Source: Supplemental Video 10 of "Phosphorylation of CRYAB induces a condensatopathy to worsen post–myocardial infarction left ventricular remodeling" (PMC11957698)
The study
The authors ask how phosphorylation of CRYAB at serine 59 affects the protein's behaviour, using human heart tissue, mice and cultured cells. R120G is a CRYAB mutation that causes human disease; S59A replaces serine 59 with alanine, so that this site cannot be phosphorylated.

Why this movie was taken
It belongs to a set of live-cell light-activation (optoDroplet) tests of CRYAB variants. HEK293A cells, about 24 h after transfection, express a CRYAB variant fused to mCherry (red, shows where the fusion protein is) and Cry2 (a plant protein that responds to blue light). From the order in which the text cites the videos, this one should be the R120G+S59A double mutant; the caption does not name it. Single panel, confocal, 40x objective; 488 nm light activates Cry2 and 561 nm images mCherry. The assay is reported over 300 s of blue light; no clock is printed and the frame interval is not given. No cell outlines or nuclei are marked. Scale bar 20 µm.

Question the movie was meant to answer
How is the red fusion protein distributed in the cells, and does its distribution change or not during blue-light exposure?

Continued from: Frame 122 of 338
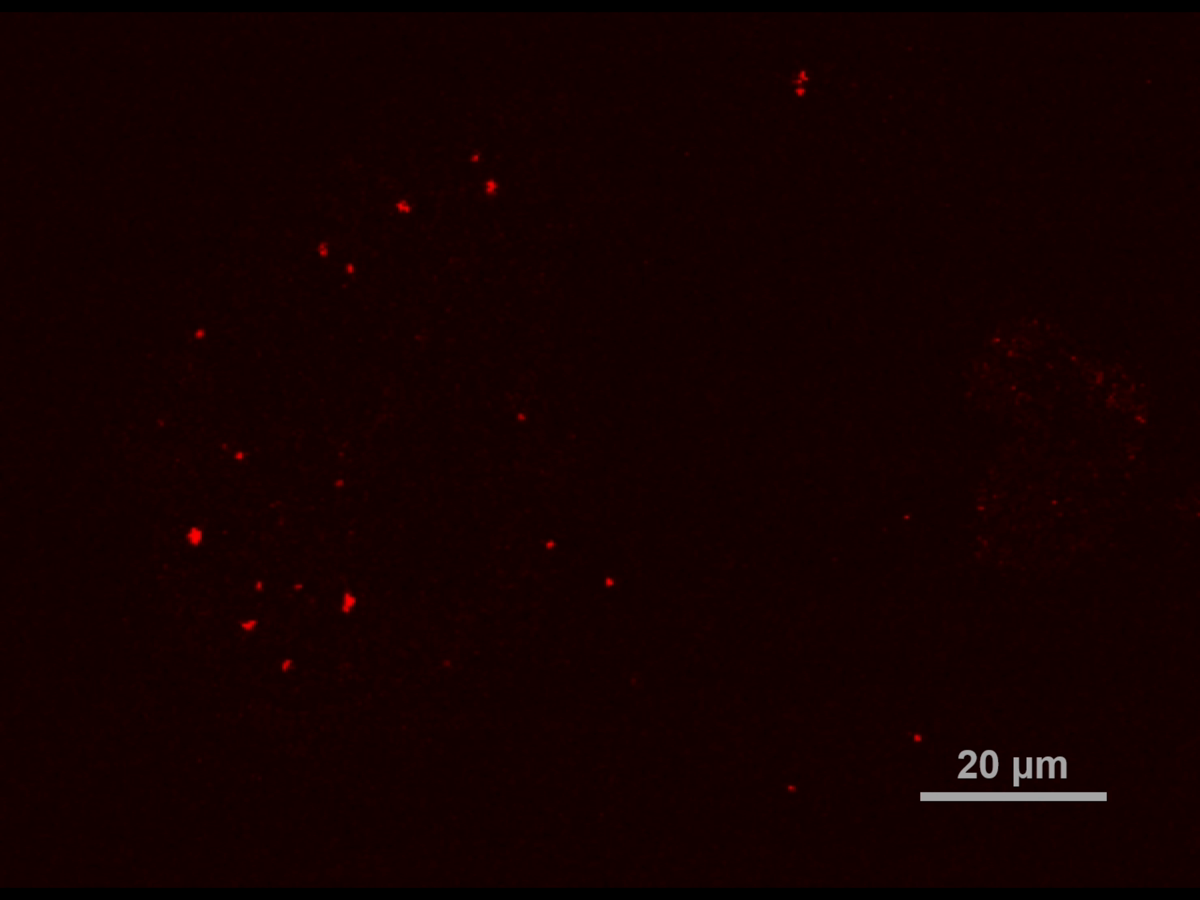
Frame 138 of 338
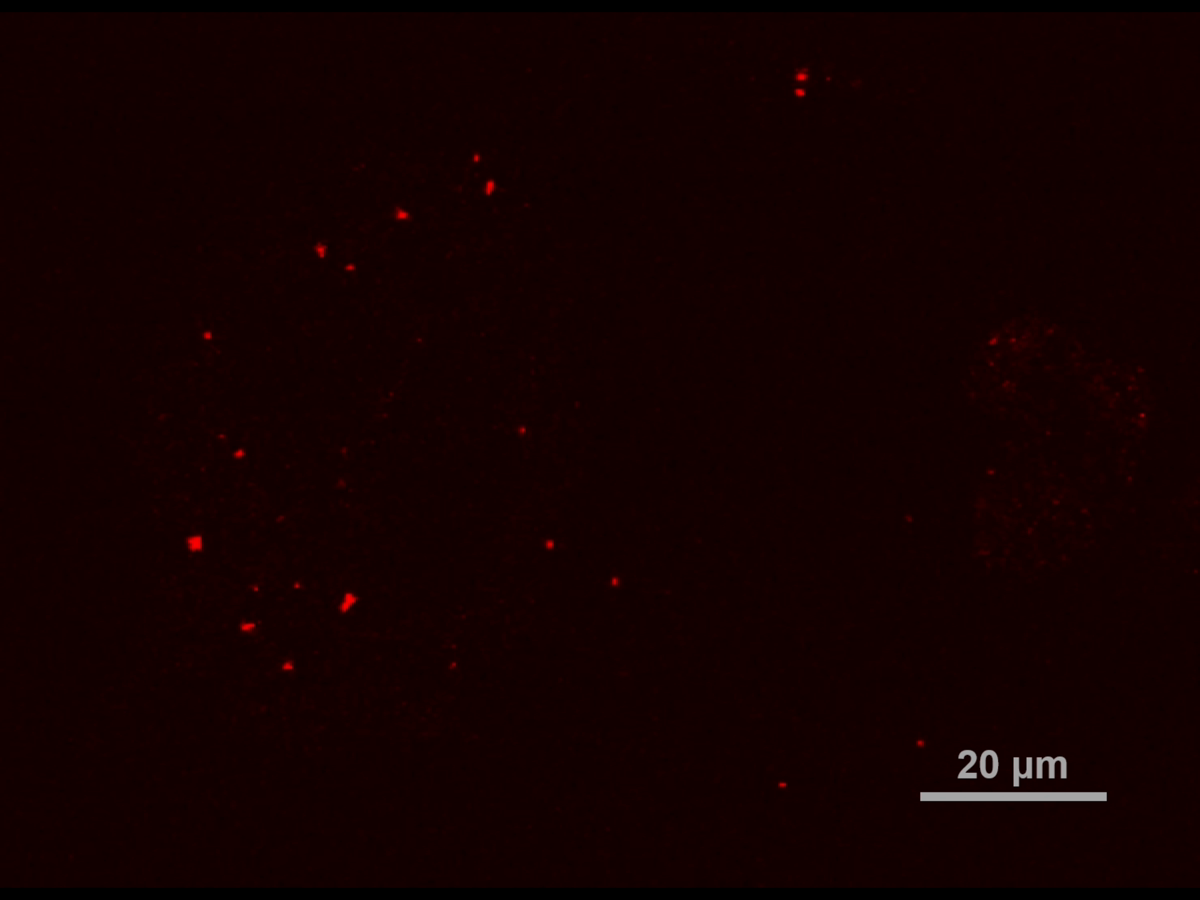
The fusion protein stays partitioned between the same assemblies and a very faint dilute pool, and continued light still recruits no clear new droplet population. The foci make small, unevenly directed moves: the largest, an upper focus and one on the left each shift about 0.8 µm, while one on the right side of the large cell dims, then reappears about 1.4 µm away. This fits jostling of the assemblies by the surrounding cytoplasm, partly in depth.

The upper-edge focus and its weaker companion remain about 3.5 µm apart, and the isolated pair stays two bodies about 1.7 µm apart. The faint material between that pair is gone, so it was not a lasting bridge or early fusion; weak puncta now lie to one side. The largest focus becomes more compact without clear growth, while the lower one stays elongated.

One inner punctum brightens and then fades, again looking like passage through focus. The smaller cell's fine puncta rearrange without coarsening.

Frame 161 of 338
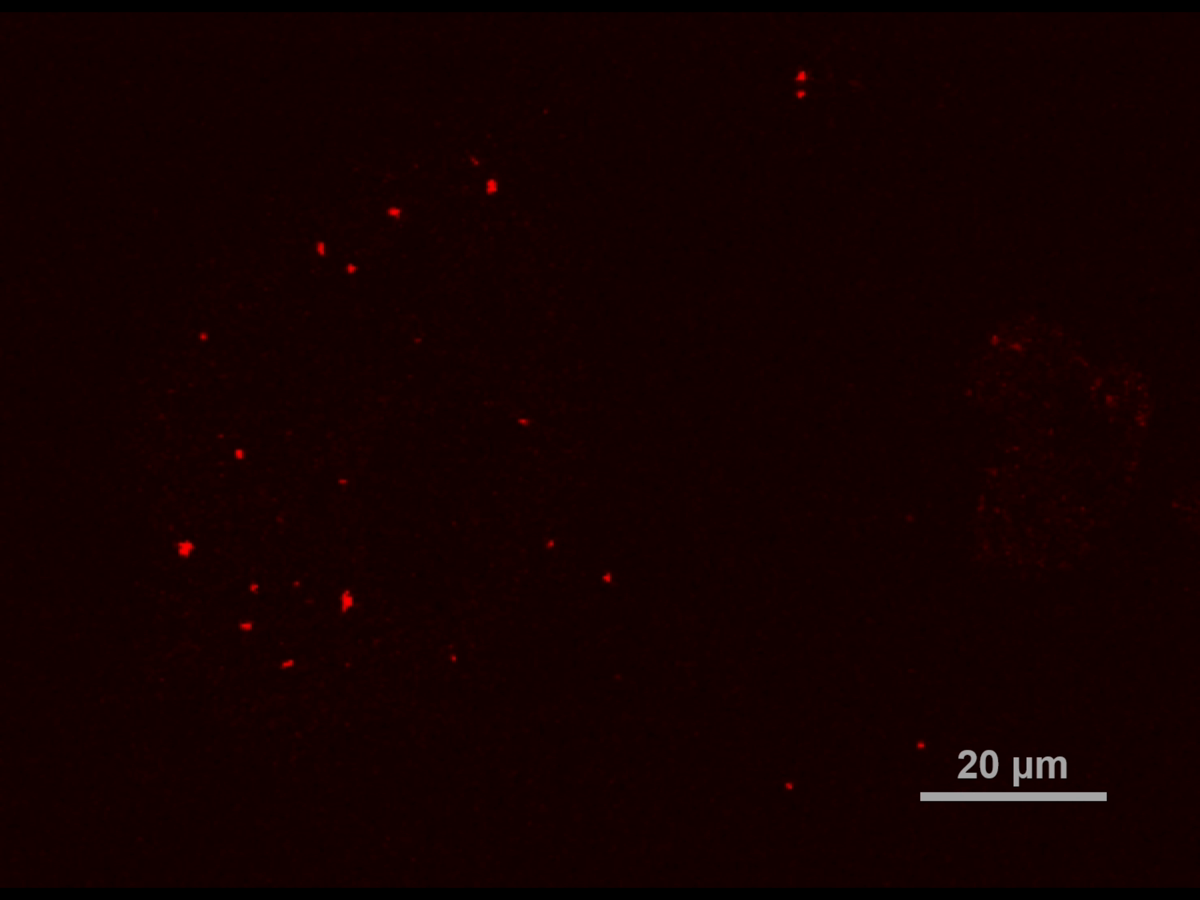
The fusion protein stays partitioned into its existing assemblies, with almost half the movie passed. Cry2 clustering can begin within seconds, but it depends strongly on Cry2 concentration and fusion partner, and cytoplasmic mCherry-Cry2 alone may cluster little [PMC5482817]. Slow activation is therefore becoming a poor explanation for the missing droplet wave. The dilute pool probably lies below the concentration needed to condense, although it fills a large cytoplasm and is not negligible in total.

The largest focus moves about 1.2 µm outward and becomes lobed again without clear growth, while several others shift 0.7–0.9 µm in different directions. This fits continued cytoplasmic jostling. The upper-edge focus and its companion remain about 3.3 µm apart, the weaker one dimming, and the isolated pair is still two bodies.

A small lower-left punctum and one inside the large cell brighten and stay brighter, so slight local recruitment is possible. Yet another inner punctum brightens and fades, and a focus on the right dims, making movement in depth at least as likely. The smaller cell's puncta stay fine, and some of its brighter ones fade.

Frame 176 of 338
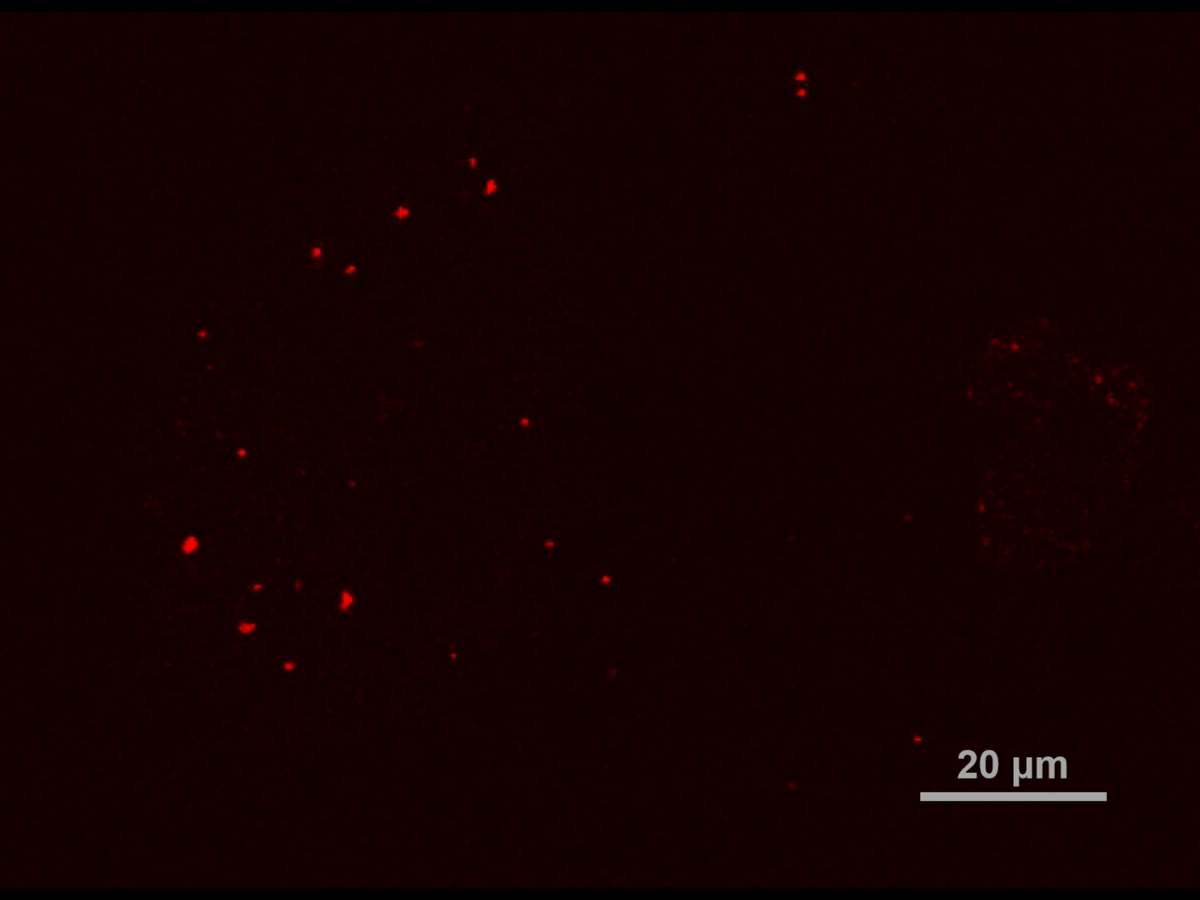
The fusion protein stays in the same assemblies, and more blue light still produces no new droplet population and no consistent growth. The main change is in the largest focus, which first becomes more lobed, then smooth and oval while moving about 0.7 µm. Its lobes have come and gone before, so this could be a clustered or soft body turning or shifting in depth as easily as liquid relaxing; it would need to stay oval to support fusion.

Other foci move 0.5–1 µm in different directions, as expected from cytoplasmic jostling. The upper-edge focus and its companion remain about 3.3 µm apart, and the isolated pair stays two bodies about 1.7 µm apart.

One punctum right of the lower group brightens then fades, while a nearby one fades then returns. An inner punctum also fades, weakening the case for local recruitment. The smaller cell's puncta shift in brightness but stay fine. The later stillness reflects a held image.

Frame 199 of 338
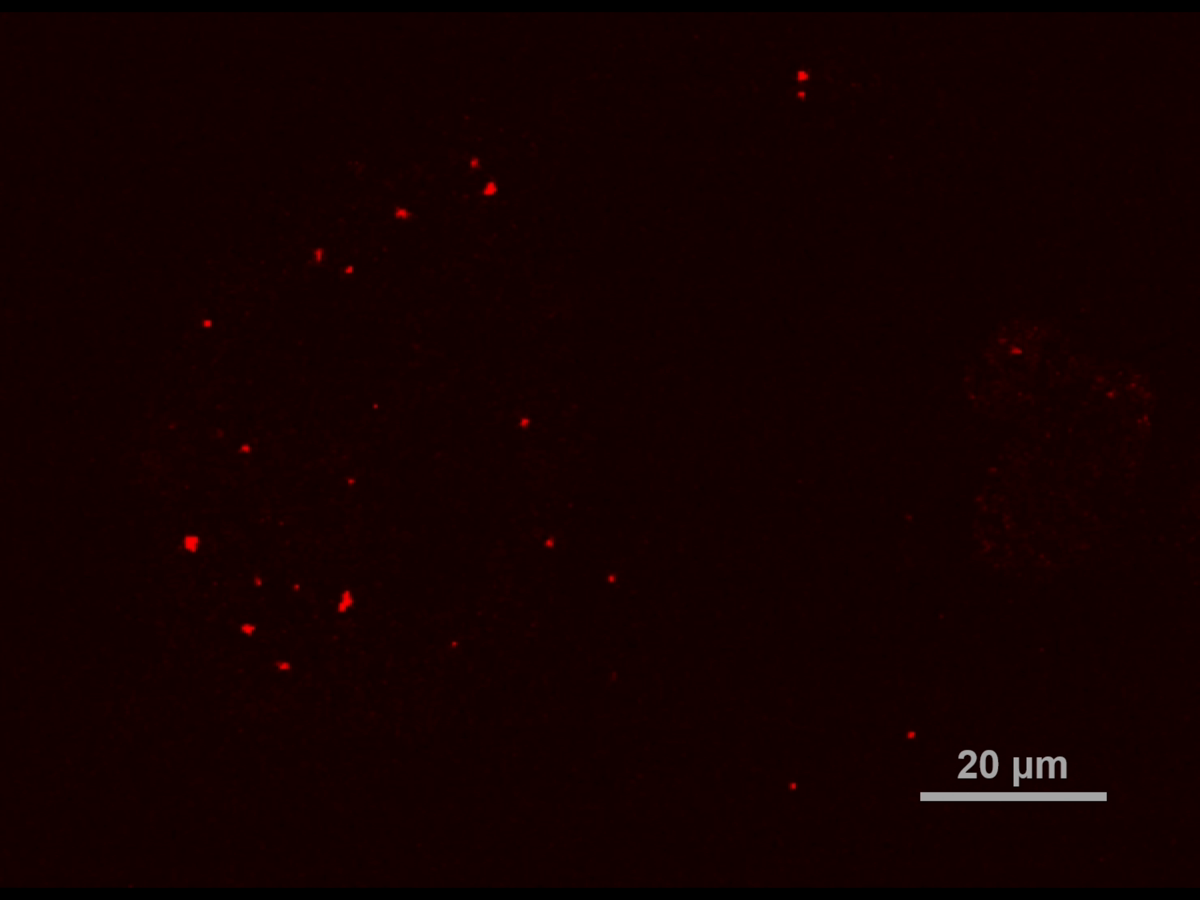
The fusion protein stays in its existing assemblies, and none of them takes on the lasting rounded form that liquid fusion would predict. The largest focus loses its oval outline, becomes lobed, turns compact, then ends angular. The earlier smoothing therefore did not last, which fits a clustered or deformable body turning or shifting in depth. The elongated lower focus ends with clearer lobes but no convincing growth.

Cytoplasmic jostling continues: one focus on the left and a weak one below the lower group each move about 1.3 µm, the left one mostly at the end, the weak one early. The upper-edge focus and its companion stay about 3.3 µm apart. The isolated pair, if anything, parts slightly, from about 1.7 to 2 µm, one member brightening as the other dims.

A weak punctum left of the scale bar brightens, dims and returns, as passage through focus would produce. One inner punctum appears only at the end, so it is not yet evidence of recruitment. Most of the smaller cell's brighter puncta fade without general coarsening.

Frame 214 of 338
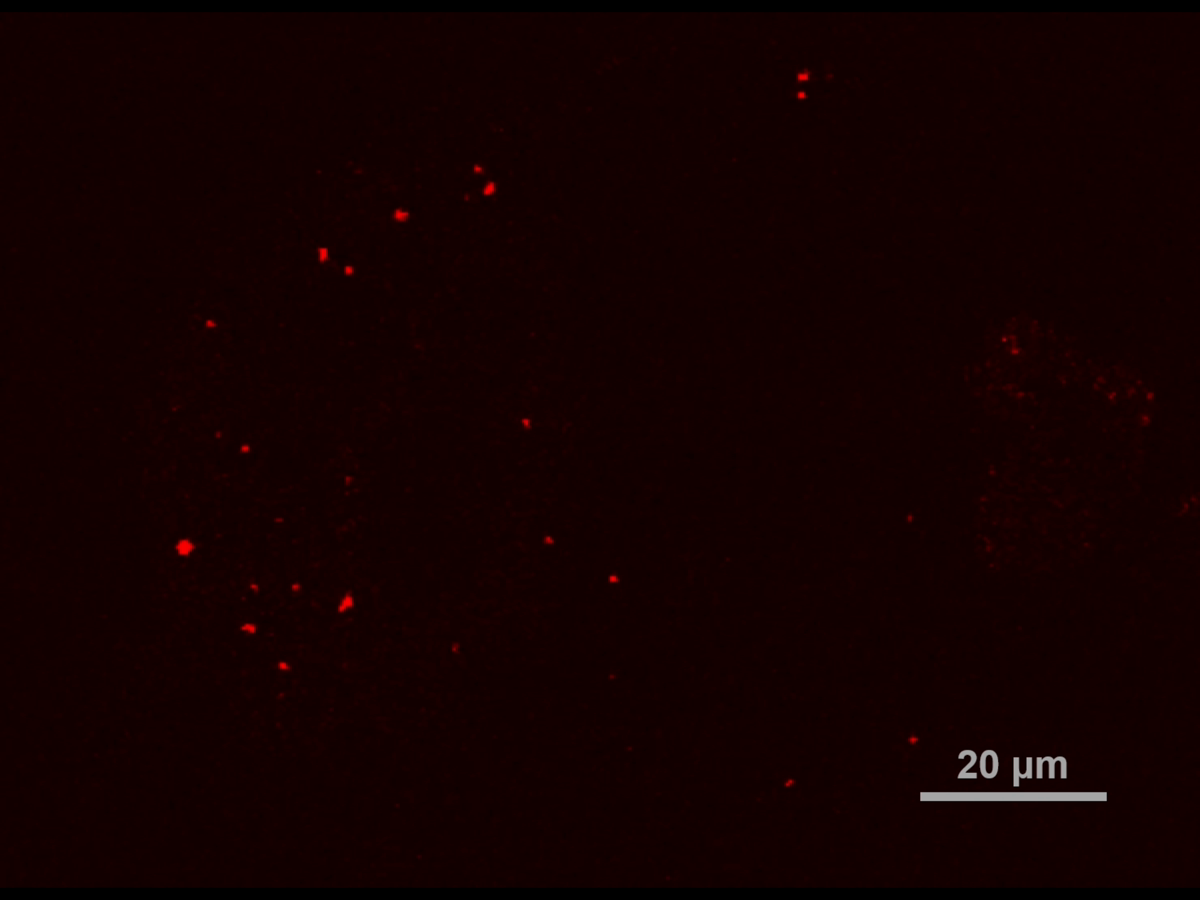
The fusion protein stays in its existing assemblies, and the one new candidate for light-driven recruitment has disappeared. The inner punctum that had just appeared is gone by mid-interval and another inner one dims, as expected from drift through focus.

Cytoplasmic jostling continues in two visible steps, because images are held between them. The largest focus moves about 0.9 µm outward and goes from angular to nearly round. It has smoothed before and lost that shape, so this does not yet show liquid relaxation. The elongated lower focus loses some of its lobing without growing.

The upper-edge focus and its companion close from about 3.3 to 2.5 µm, the companion dimming and then returning, with a faint third punctum nearby, but none merge. The isolated pair remains two bodies about 1.9 µm apart, with the dimmer member brighter again. Two upper-left foci also brighten, but others weaken, which argues against general recruitment. The smaller cell's puncta redistribute, a few brightening along its edge, and stay fine.

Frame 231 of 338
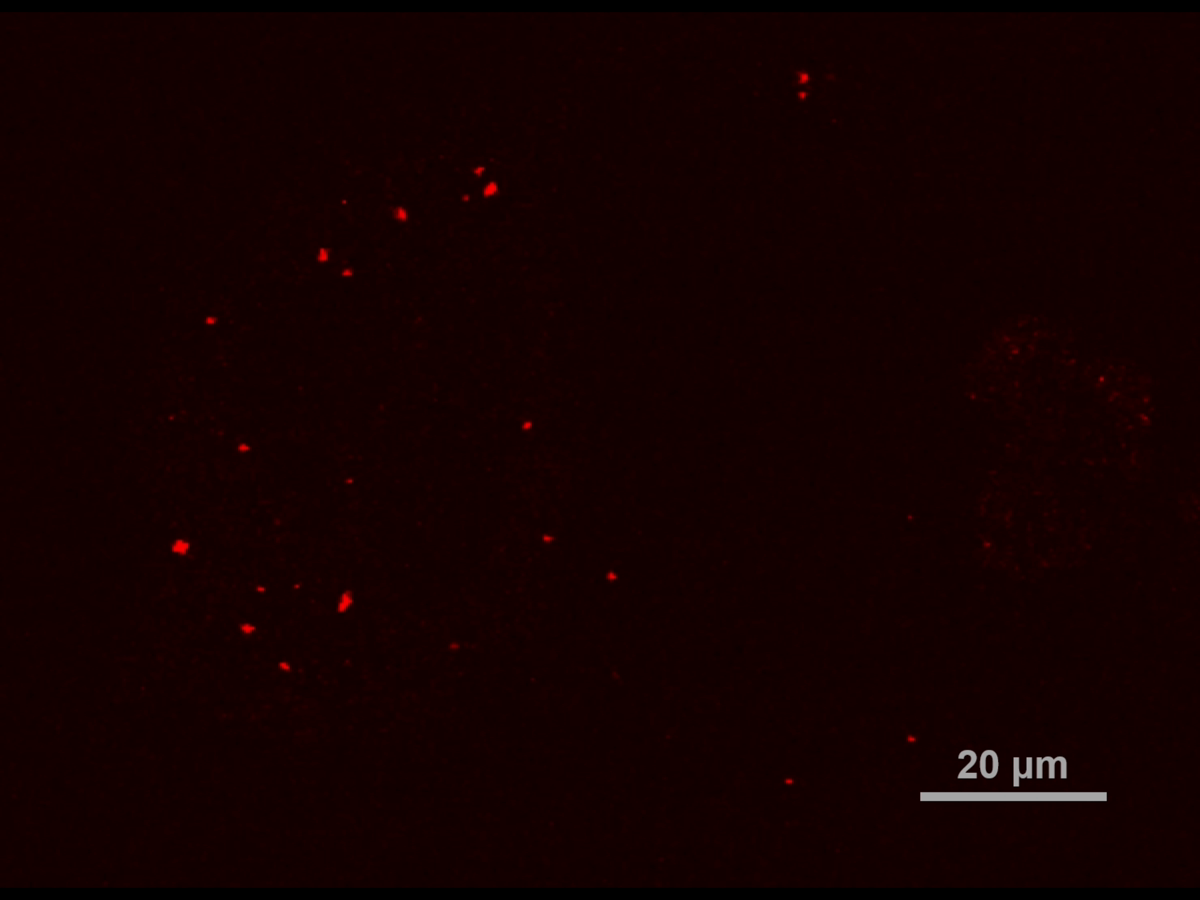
The fusion protein remains in its existing assemblies, and the largest one again fails to keep a rounded form. It loses its nearly round outline at the first of two visible steps, becomes lobed and ends so, shifting only about 0.4 µm. A relaxed liquid drop should not become lobed again on its own, so a clustered or deformable body turning or moving in depth fits better, though a body about 2 µm wide is barely resolved here and its outline is weak evidence. The elongated lower focus briefly looks fuller, then narrows with a lobed outline, so it shows no lasting growth.

The upper-edge focus and its companion stay about 2.4 µm apart after their earlier approach. The faint third punctum beside them brightens at the last step, but none merge. The isolated pair also remains two bodies.

One small punctum appears along the upper-left arc only at the end, while several weak inner ones fade, again favouring drift through focus over light-driven recruitment. The smaller cell's puncta redistribute, with a few brighter points but no general coarsening.

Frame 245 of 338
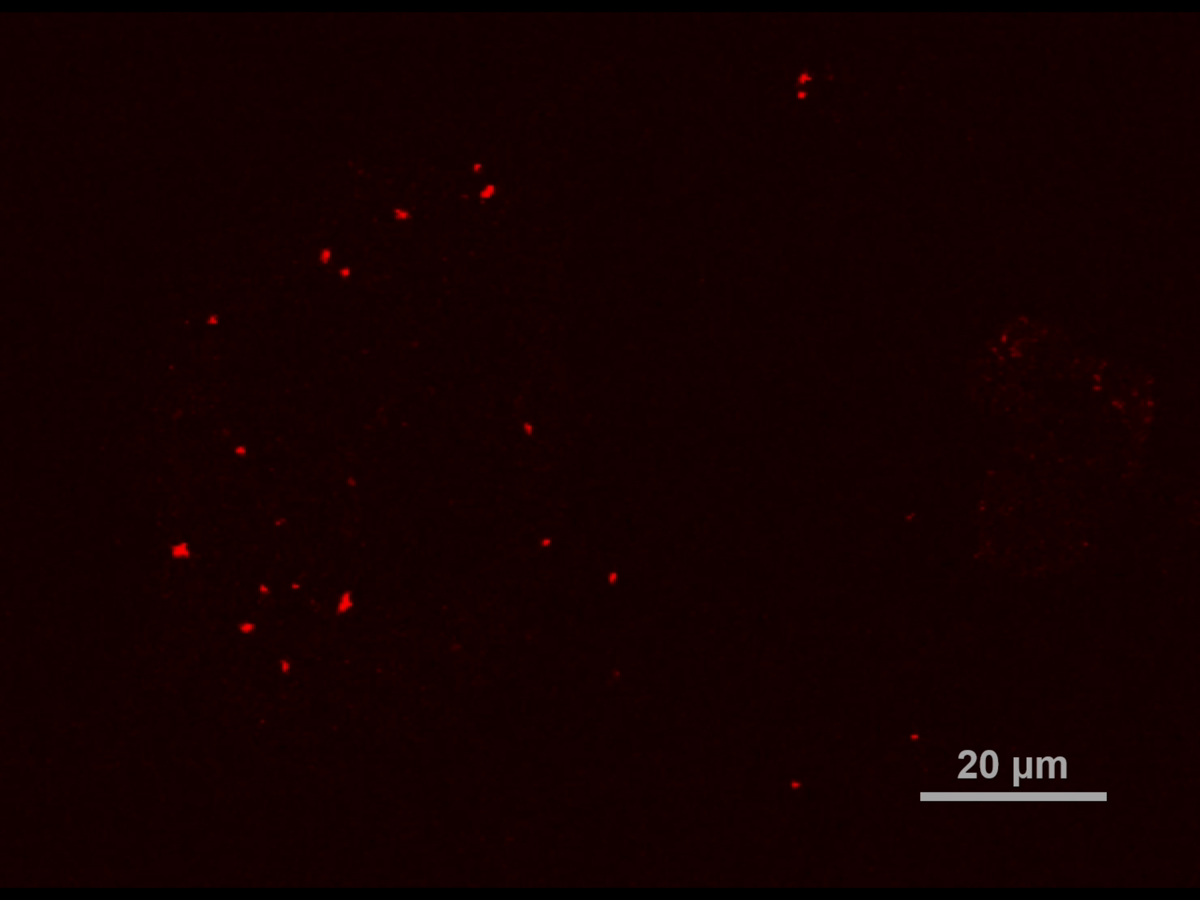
The fusion protein stays in its existing assemblies, and the weak puncta that might have marked light-driven recruitment do not last. The small one that had just appeared along the upper-left arc is gone at the first of two visible steps. Another then shows beside a left-hand focus and fades by the second. An inner punctum above the lower group becomes clearer at the end, while one nearby and one below the lower group dim, so passage through focus remains the likelier cause.

The largest focus repeats its cycle, from lobed to smoother oval to angular, again without holding the round form expected of a relaxed liquid drop.

Cytoplasmic jostling is modest: most foci move less than about 0.5 µm, the lowest isolated one about 0.8 µm. The upper-edge focus and its companion part slightly, from about 2.4 to 2.9 µm, and their third neighbour fades without any visible merger. The isolated pair stays separate. The smaller cell's puncta redistribute along its edge but remain fine.

